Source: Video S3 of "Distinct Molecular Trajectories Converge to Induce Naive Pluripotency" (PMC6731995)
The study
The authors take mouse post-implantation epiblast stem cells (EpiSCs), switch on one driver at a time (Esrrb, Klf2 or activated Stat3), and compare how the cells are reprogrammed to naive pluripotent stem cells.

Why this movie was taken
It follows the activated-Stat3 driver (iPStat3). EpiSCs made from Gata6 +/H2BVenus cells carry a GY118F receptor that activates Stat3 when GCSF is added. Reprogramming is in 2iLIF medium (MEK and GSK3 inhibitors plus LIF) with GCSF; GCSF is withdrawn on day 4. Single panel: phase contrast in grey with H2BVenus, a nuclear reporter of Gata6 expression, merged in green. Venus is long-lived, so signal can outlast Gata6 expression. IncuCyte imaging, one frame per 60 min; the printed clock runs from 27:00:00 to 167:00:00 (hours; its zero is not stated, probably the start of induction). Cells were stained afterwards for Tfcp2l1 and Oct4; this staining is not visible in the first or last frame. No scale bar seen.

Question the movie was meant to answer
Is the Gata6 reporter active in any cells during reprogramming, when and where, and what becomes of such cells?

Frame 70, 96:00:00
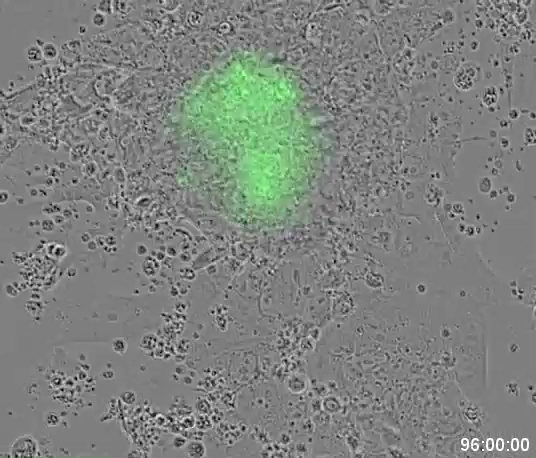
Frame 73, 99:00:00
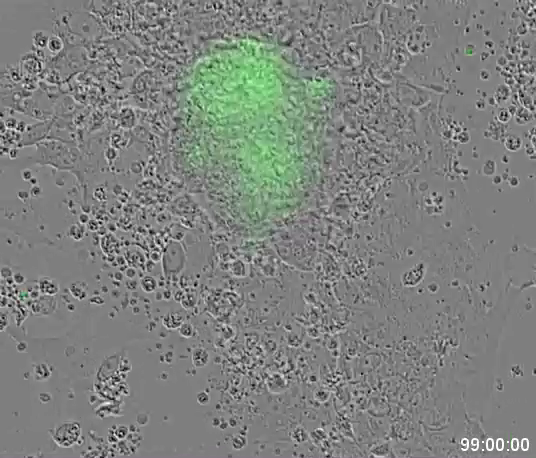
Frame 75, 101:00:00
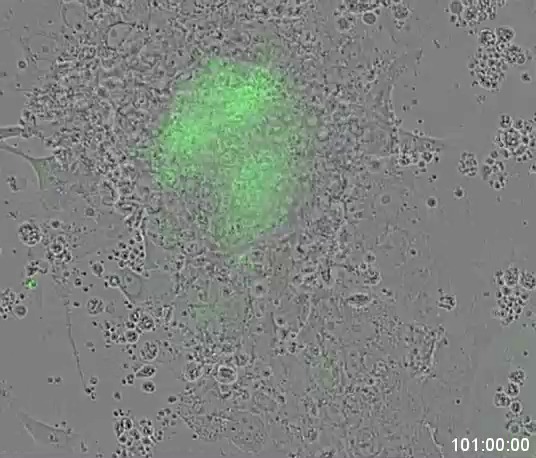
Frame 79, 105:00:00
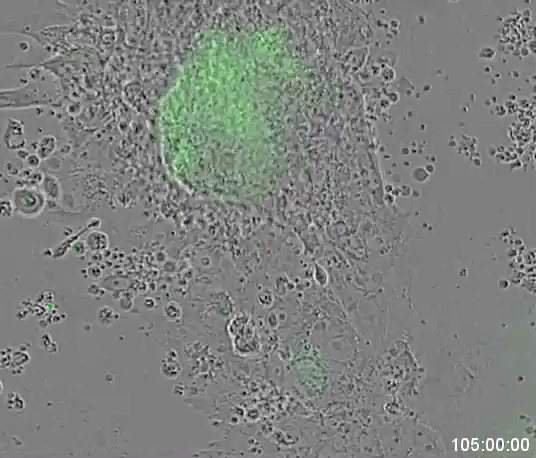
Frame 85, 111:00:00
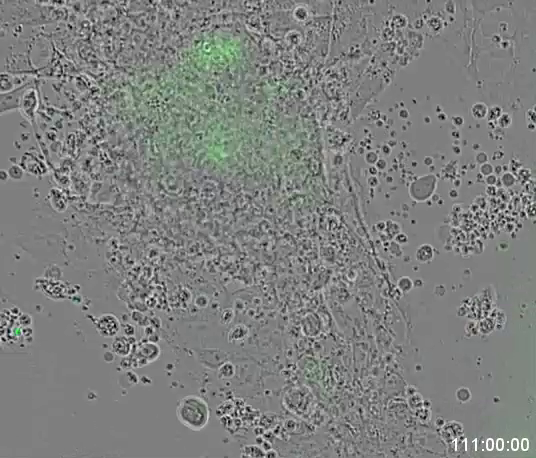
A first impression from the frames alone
Summed H2BVenus falls too fast, and in the wrong way, to be explained by dilution through division. Seen: reporter summed over the mass falls by about a third from 101 to 105 h, falls little until 108 h, then by nearly half by 111 h, leaving faint patches by 119-124 h. Established: division halves Venus per nucleus but does not lower the sum over all descendants, and the reporter is described as long-lived. Inference: my notes leaned on dilution, but a falling total needs something else, such as Venus degradation, death or shedding of positive cells, export from view, or spreading until many nuclei drop below detection. The two steep steps separated by a near-pause also look unlike a smooth decay after promoter shut-off. If the loss is selective removal or dispersal of Gata6-positive cells, the movie does not simply show cells switching Gata6 off on the way to naive pluripotency.

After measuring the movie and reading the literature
Green reporter fades, but video cannot count it
In the one colony filmed, the green Gata6 reporter fades over about a day, but the fall is smooth within error rather than two-stepped, and the processed video cannot tell dilution below visibility from real loss of reporter protein or of cells.

Tests this claim needs, and that cannot be run here: raw fluorescence totals, a constitutive nuclear marker, death scoring and a measured Venus half-life. So the cause of the fading is untested, and everything below concerns 1 colony in 1 movie.

A stable reporter fades per nucleus as cells divide, but its sum over all descendants should hold. The first reader used this sound rule to argue that Gata6::H2BVenus vanishes too fast, in two steps. The fall is there: 1025k at 101 h, 719k at 105 h, 459k at 111 h, 47k at 124 h. The two steps are not established: a smooth curve beats two jumps in 3 of 3 windows, although a single step almost ties.

Some results support the first reader. Noise within 99-113 h is only about double that before, the signal stays low after 111 h, and the 98-110 h fall outruns a 1.4-fold growth of the green footprint. Some real loss of Venus is therefore plausible.

Other results show why the displayed sum is not a protein total. Between 68 and 96% of pixels read exactly zero green in 46 of 46 frames, so faint spread signal is deleted. Cell-free ground leaves zero at 100 h, when the view jumps 38 pixels sideways. Totals later run 85k, 320k, 81k in successive hours, which no histone reporter can do. Keeping the 98 h signal constant, spreading it threefold above a floor of 30 levels leaves 9% on screen; a floor of 10 leaves 57%. The true floor is unknown, and at the measured 1.4-fold spread even a floor of 45 leaves 60%, slightly above the observed 54%.

Sibling Video S2 gives a warning and a parallel. Its view shifts at 100.8 h and colony green then jumps from 439k to 1543k in one frame. Day 4 is when induction is withdrawn; that handling caused either change is inference. Its T::GFP later vanishes with a final half-life of 2.6 h in a colony that persists and turns Rex1-orange (Figure 3E).

Selective removal is weakly supported: debris carries at most 2.7% of the signal in 98-113 h and the phase colony expands. Death with loss of fluorescence, followed by overgrowth of negative cells, is not excluded.

The paper prints the fading in Figure 4F, with a Tfcp2l1-positive endpoint, without summing it. Freyer's allele paper already warns that Venus outlasts GATA6. What remains is an uncalibrated total, most simply read as reporter shut-off, dilution, some turnover and display clipping, at about 60%.

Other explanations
1. Venus protein loss beyond dilution as the main cause: 28%. For: the 98-110 h fall (half-life 12 h) outruns footprint growth of 1.4-fold; all brightness thirds fall alike at 110-111 h; slow decline already at 87-98 h. Against: the paper and Freyer describe Venus as long-lived or perduring, without a half-life in hours; display is not calibrated. Untested.
2. Selective death, shedding or dispersal of Gata6-positive cells: 8%. For: much debris; dying cells may lose fluorescence, which this file cannot exclude. Against: debris region at most 2.7% of the total in 98-113 h; phase colony persists and expands; endpoint colony Tfcp2l1-positive. But expansion could come from reporter-negative cells, so survival of the positive ones is not shown cell by cell.
3. Export from view: 3% as main cause. For: 72k in the top strip at 112-113 h, 15%. Against: most loss is in the central colony.
4. Photobleaching: 1%. No dose information; it cannot give rebounds.

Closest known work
Nearest opened: PMC6731995 (source), same movie and fading in Figure 4F; it has no summed signal. 
PMC4619391 (opened, passages), Freyer 2015, the Gata6 H2B-Venus allele: Venus can perdure in GATA6-negative epiblast and the authors suggest a destabilised reporter to see when the gene turns off. Same reporter, embryos, no half-life in hours in passages read.
PMC3663770 (opened, passages): CBF:H2B-Venus, perdurance as short-term tracer; no half-life found.
PMC2408727 (opened, passages): H2B-GFP in blood stem cells; no turnover value in passages read.
PMC2876051 (opened, keyword search, no match).
PMC12193387, PMC10874857, PMC9308780 (not opened, search result only): fly fluorescent protein turnover; GATA6 with SOX2 or NANOG in ES cells.
Left as new: only an uncalibrated fall of summed display signal in 1 colony. Five searches found no H2B-Venus turnover in EpiSC reprogramming.

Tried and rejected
Two-step model: worse than a smooth curve in 3 of 3 windows (the first attempt, a check, crashed). My first draft leaned on noise for the whole fall: rejected, since 99-113 h is only about twice as noisy as 88-98 h. Phase sharpness as cause of jitter: correlations 0.14 and -0.08; this does not test fluorescence focus. Plain phase correlation gave false shifts and was replaced. A pure offset for every hour: rejected at 110-111 h; 120-122 h resembles an offset that appears and vanishes. Shed green debris or exit as main cause: too little signal. Not testable: keyframe effects, the true floor, gain.

